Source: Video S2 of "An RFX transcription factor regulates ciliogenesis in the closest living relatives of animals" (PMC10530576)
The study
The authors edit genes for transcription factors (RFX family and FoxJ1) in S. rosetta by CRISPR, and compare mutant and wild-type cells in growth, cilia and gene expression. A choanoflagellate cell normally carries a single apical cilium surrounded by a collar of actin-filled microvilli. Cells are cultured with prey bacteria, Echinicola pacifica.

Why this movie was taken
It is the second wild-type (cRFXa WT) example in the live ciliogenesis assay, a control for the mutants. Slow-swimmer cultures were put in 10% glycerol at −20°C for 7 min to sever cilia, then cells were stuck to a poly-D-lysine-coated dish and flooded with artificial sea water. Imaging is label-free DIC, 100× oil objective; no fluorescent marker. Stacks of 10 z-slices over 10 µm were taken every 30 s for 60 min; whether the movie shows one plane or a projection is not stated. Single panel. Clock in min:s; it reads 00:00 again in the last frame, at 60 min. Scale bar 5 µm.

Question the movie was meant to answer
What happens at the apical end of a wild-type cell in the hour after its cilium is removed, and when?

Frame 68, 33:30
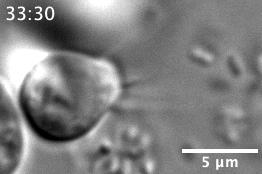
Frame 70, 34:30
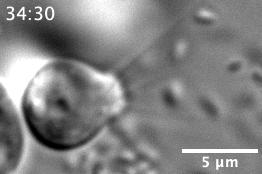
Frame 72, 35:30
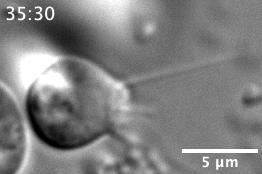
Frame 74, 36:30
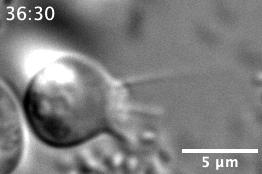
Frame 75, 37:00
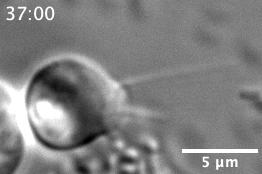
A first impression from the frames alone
Second-growth kinetics point to a leftover stump, possibly from breakage at the kink. Seen and measured by eye: about 1 µm at 35:00, 2.4-2.5 µm at 36:30-37:00, 4 µm at 39:00, just over 5 µm at 41:30. Inference: extending the 37:00-41:30 slope (about 0.5-0.6 µm/min) backwards reaches zero near 32-33 min, when the kinked first shaft was still visible and before the apex looked bare. Either growth began much faster, or a roughly 1 µm stump survived out of view. A stump would fit a shaft breaking at the kink within its first micrometre better than complete withdrawal followed by a new start, and would explain the missing lag.

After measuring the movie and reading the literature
Regrowth after ciliary collapse needs no leftover stump
In one choanoflagellate cell the first regrowing cilium crumpled at its base and was lost, and a new one was measurable about two minutes later; its growth line starts oddly early, but so do three of three regrowths in two mutant cells whose front ends looked bare just before, so a leftover stump is not required, though it is not ruled out.

A wild-type S. rosetta cell regrows a cilium, loses it about 33 min into the movie and grows another. The first reader noted that the second cilium's length, traced backwards, reaches zero before the apex looks bare, and suggested that the first shaft had snapped and left a stump. The decisive test, all z-planes with an axoneme marker, cannot be run here.

The lengths are real. The shaft measures about 1.0 µm at 35:00, 2.2-2.3 at 36:30, 3.5-4.3 at 39:00 and 4.3-5.6 at 41:30, by automatic and hand placement. The slope is 0.56-0.66 µm/min and the line crosses zero near 33 min, uncertain by one to two minutes.

The inference does not follow. First, the 'bare' frames are not clean. From 33:30 to 34:30 the cell shifts, and bacteria and collar rods lie over the apex. A pasted 0.3-0.5 µm stub is not noticeable at 34:30 and 0.85 µm barely is. A young nub would be missed, as would a stump.

Second, the mutant movies give a control. In 3 of 3 regrowths fitted (two in S3, one in S4), the line also reaches zero before or during frames that look bare, 1.0-2.1 min ahead of the first visible nub, against 1.8-2.1 min here. In those frames a pasted stub is seen from about 0.3-0.5 µm. The early intercept is thus not specific to this cell, and regrowth follows collapse without a long lag in these cases.

One measurement goes against me. Expressed as length, the mismatch is larger here: 0.86-0.89 µm predicted in the last obscured frame, against 0.15-0.56 µm in the last bare frame of the controls. A stump therefore keeps about 13%.

Before the loss, the shaft thickens at its base at 30:30-31:30, kinks at 32:00-32:30 and is crumpled at 33:00, much as in the S3 collapse. No detached fragment was recognised, though among bacteria and in one displayed view that is weak evidence. Resorption in this cell is inferred; it was not seen to completion.

This fits the collapse and resorption that the authors draw, count at 1.00 per wild-type cell per hour, and describe as typically complete in one minute. In mammalian cells cilia can be shed in part, so breakage is plausible in general.

Second growth was about twice as fast as the first in this one cell; the S3 mutant did not repeat it. The event type is in the source paper; the stump is not supported.

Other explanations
(a) Break at the kink leaving a stump up to about 1 µm: about 13%. For: kink in the first micrometre; apex obscured; the 0.86-0.89 µm predicted at 34:30 exceeds the 0.15-0.56 µm of the controls. Against: no detached fragment recognised by eye in a full-field sheet of 32:30-37:00, though bacteria and one plane make that a weak test; basal thickening and crumpling resemble S3. 
(b) No loss, only tilting out of the plane and back: about 7%. For: the apex moves at 33:30-34:30, and a faint long line crosses the field at 34:00, possibly a collar microvillus. Against: with the upper collar rod back in view from 35:00, a discrete tip advances from 1 to about 5 µm in 6.5 min. 
(c) An unusually fast start after complete loss: not needed, but not separable from the first explanation. Early slope to 39:30 is 0.74 / 0.63, against 0.66 / 0.56 µm/min to 41:30.

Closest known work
PMC10530576 (opened): nearest; same movie and assay, with collapse, resorption and a new round of growth reported and counted. Left as new: only length kinetics of one second growth. 
PMC7895527 (opened by keyword): S. rosetta retracts its flagellum under confinement and regrows it near the same position after release. Same: loss and regrowth in one cell. Differs: confinement-induced, full-grown flagellum. 
PMC6699714 (opened by keyword): mammalian primary cilia; 84% of loss events were instant or combined (shedding), with partial shedding and possible short axoneme stubs in fixed cells. It makes rival (a) plausible in general; different cell and setting. 
Searches for stump regrowth and deflagellation kinetics gave nothing closer by title and opening.

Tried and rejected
Automatic tips failed on some first-growth frames with a bacterium or out-of-plane shaft, so hand and automatic lengths are both given. Registration failed at 37:00. Bootstrap intercepts and quadratics are wide. Pasted-stub tests and fragment search were judged by eye; the stub was placed outside the halo in S3/S4, so a shorter one at the membrane could hide there too. S1 growth was viewed but not fitted.

